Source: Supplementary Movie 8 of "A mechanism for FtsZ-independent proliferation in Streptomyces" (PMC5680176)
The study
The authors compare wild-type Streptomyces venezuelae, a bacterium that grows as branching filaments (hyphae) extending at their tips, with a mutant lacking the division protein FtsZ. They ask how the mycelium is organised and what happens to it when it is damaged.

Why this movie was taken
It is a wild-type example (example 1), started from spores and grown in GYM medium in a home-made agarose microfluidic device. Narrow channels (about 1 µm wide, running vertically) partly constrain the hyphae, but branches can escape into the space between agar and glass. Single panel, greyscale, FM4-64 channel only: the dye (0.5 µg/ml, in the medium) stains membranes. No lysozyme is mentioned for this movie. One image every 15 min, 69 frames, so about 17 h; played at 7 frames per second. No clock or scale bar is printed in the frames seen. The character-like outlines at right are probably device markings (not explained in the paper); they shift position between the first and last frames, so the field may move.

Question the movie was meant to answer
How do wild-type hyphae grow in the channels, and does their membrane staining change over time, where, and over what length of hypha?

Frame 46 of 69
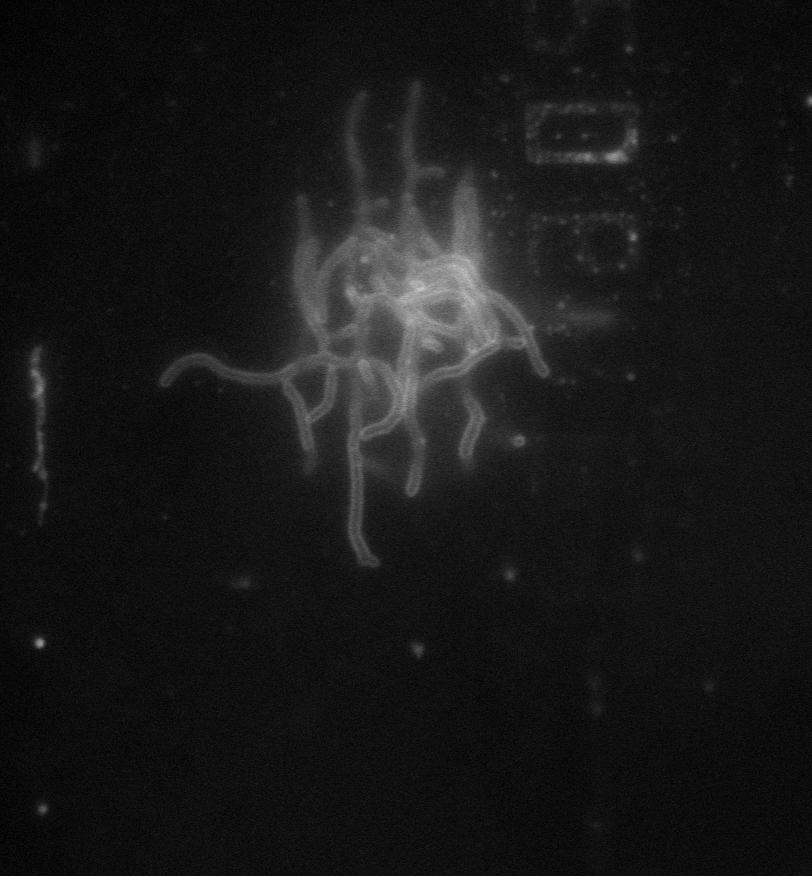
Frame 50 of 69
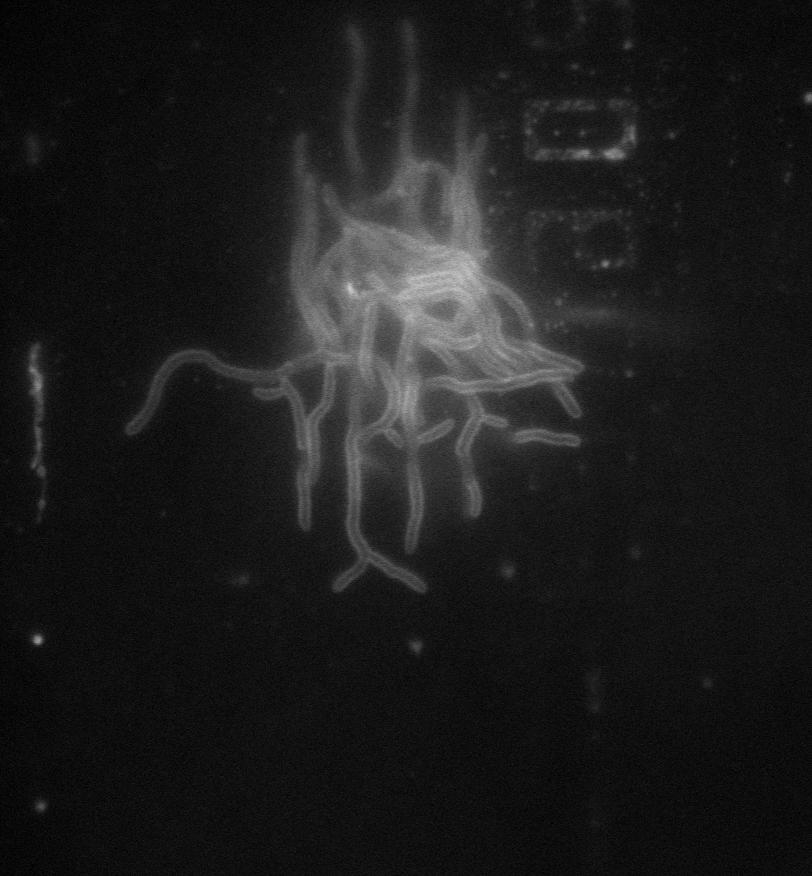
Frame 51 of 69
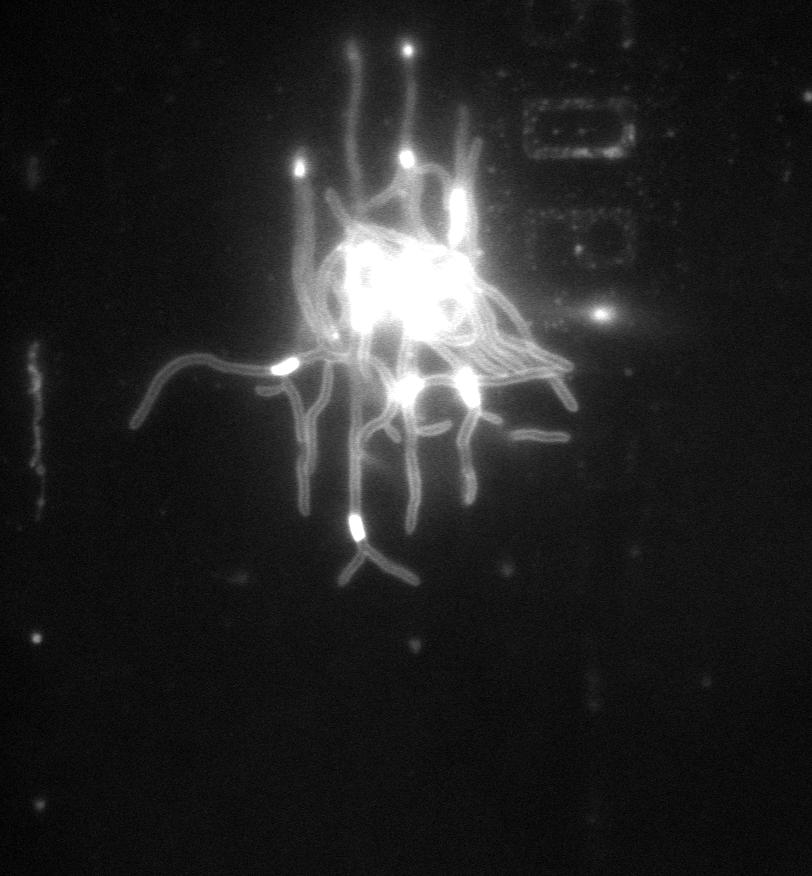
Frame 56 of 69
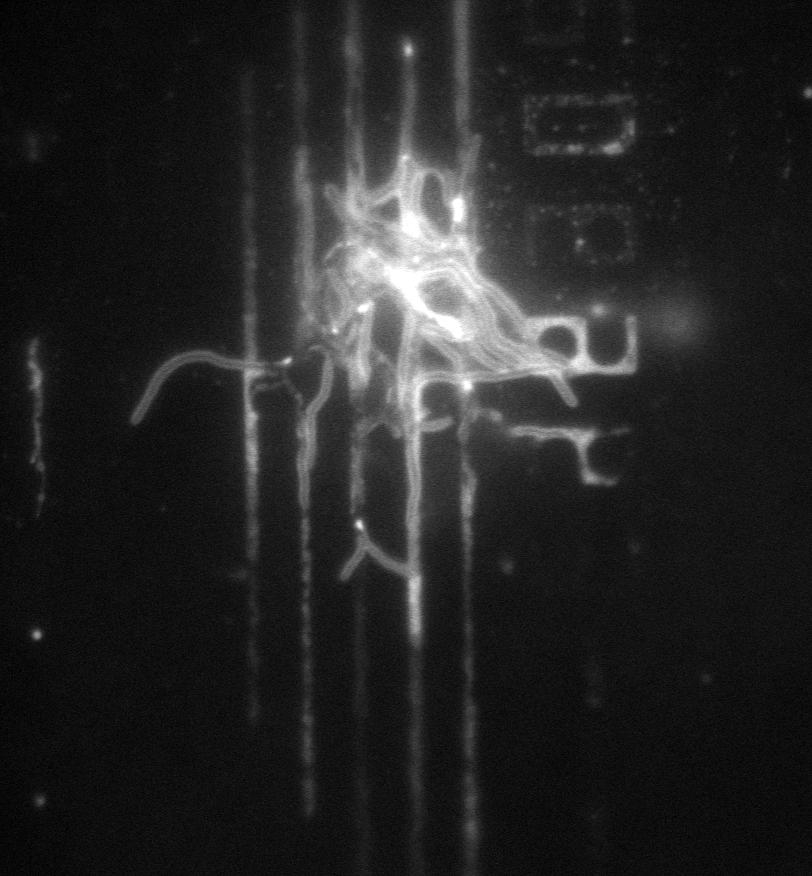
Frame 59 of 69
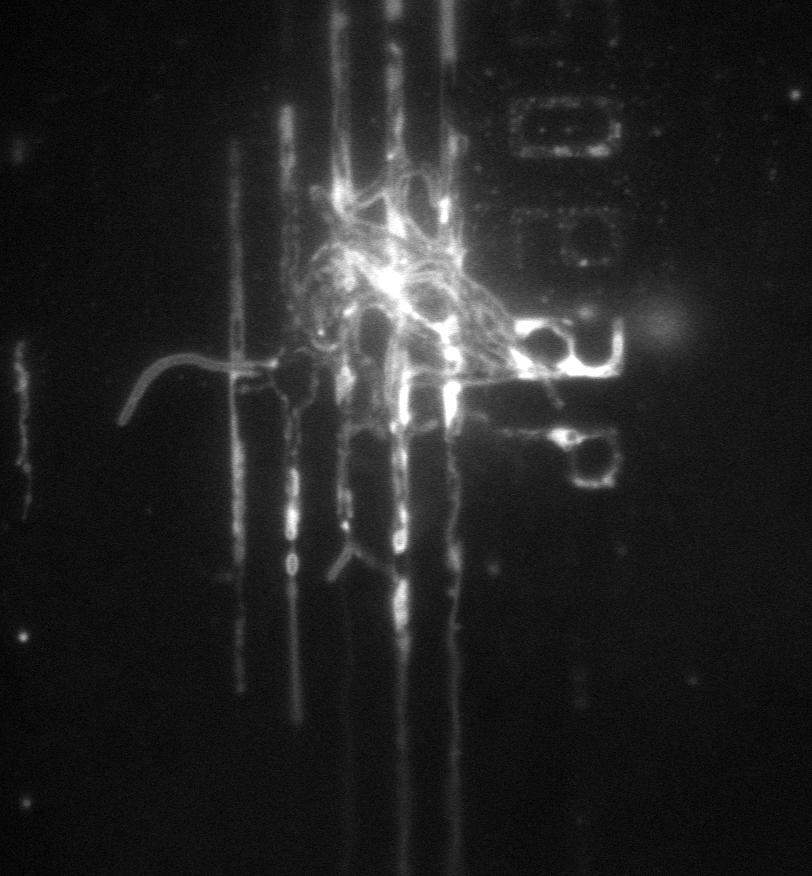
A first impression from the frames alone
Growth stops and FM4-64 surges across the whole mycelium within one 15-minute interval. Seen: leaders still advance up to frame 50. In frame 51 the core saturates, scattered outer stretches light up, and even hyphae without bright stretches stain more strongly, while the dead channel filament does not change. Growth never resumes. Known: septa normally confine damage in wild-type Streptomyces. Inference: one connected cytoplasm or one shared trigger best explains simultaneous failure of widely separated regions. This contradicts what a compartmented wild type should do.

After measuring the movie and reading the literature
A mislabelled mutant movie explains the whole-colony collapse
This one bacterial colony really does stop growing and take up more membrane dye all over within 15 minutes, but the file almost certainly shows the mutant without internal walls, not the wild type, so the collapse is what the paper already reports.

Two things stay untested: the strain cannot be read from the pixels, and 15-min sampling hides where and why the collapse began. There is one colony and one event.

The event is real. Between frames 50 and 51 the mycelium goes from no saturated pixels to over ten thousand, while the field median and the dead filament stay put. All 8 hyphal regions brighten, but outside the core and upper leaders only modestly, with some contribution from growth into the mask and glare. In bright field, 13 of 13 measurable tips stop and 12 of 13 move backwards by 6-18 pixels; one short branch hardly moves and three could not be read. A whole-colony fit shrinks by 1-2% at that step only. Turgor loss would explain this, but is inferred. Bright-field darkness persists for over an hour and then declines over about two hours.

The premise is almost certainly wrong. MOESM9, listed as a mutant FM4-64 movie, is bright field of this very colony, matching at 9 of 9 frames tested. MOESM8, listed as mutant bright field, is an FM4-64 movie of septate hyphae containing the event printed as wild type in Fig. 2a-c, which the text takes from Movie 8. The simplest reading is that three files were rotated on upload and this is the true Movie 7, a delta-ftsZ mutant. The colony also grows from a fragment, as the mutant preparation did, and shows no cross-walls by eye. My automatic septum count does not settle that point: it found none on hyphae in frame 50, but misses too many visible septa in wild type to be a fair test. Of the four septate movies opened, none shows a whole-colony surge.

With the label corrected, the finding is the paper's own: the mutant behaves as one compartment, whole microcolonies lyse, wild-type lysis stays local, and lysis raises membrane staining. The first reader's idea of a connected cytoplasm is thus probably right, for the mutant; the stated contradiction with compartmented wild type is not supported. A shared external trigger cannot be excluded here, since no second live mycelium is in view. Supplementary Fig. 3b does show a lysed mutant colony beside an intact one in another field.

What is left is the staging of collapse in one colony, and the paper already mentions arrested mutant colonies that stay phase dark under lysozyme. The useful outcome is the warning that MOESM8, 9 and 10 do not match their descriptions.

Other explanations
1. Genuine wild type failing despite septa (about 3%): needs the label right; against it are the file pairing, the match of Fig. 2a-c to MOESM8 and the fragment start. The lack of visible septa counts against it only by eye. 2. External insult as the trigger, compatible with mutant identity (about 5%): not testable here, since no second live mycelium is in the field; the dead filament controls only for imaging and dye level. 3. Imaging artefact (below 1%): markings, background and dead filament are unchanged, and arrest and retraction appear independently in bright field. 4. Phototoxicity or confinement stress as the trigger: untested; the paper suggests growth plus torsional constraint.

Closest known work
PMC5680176 (opened, source) is nearest: same phenomenon, and probably this very colony as Movie 7. Left over: tip retraction and the delay before density is lost in this device, not found in the passages read. PMC8748795 (passages opened): delta-sepX S. venezuelae without cross-walls shows frequent lysis and agrees with the ftsZ result; different gene, and no timing of whole-colony collapse in the passages read. PMC4909990 and PMC4990651 (abstracts only): cross-membranes proposed as another form of compartment, which the source paper disputes.

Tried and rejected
Pixel duplicate of MOESM9: no, 0 of 69 frames identical; it is the other channel. Exposure, scaling and drift: rejected. Wild-type whole-colony collapse in MOESM8, 11-13: 0 of 4; saturation jumps in MOESM11 fall at separate places and times. Automatic septum count: inconclusive, low recall on visible septa. An earlier draft said all tracked tips retract; the wider count is 12 of 13, with 3 more unmeasurable.

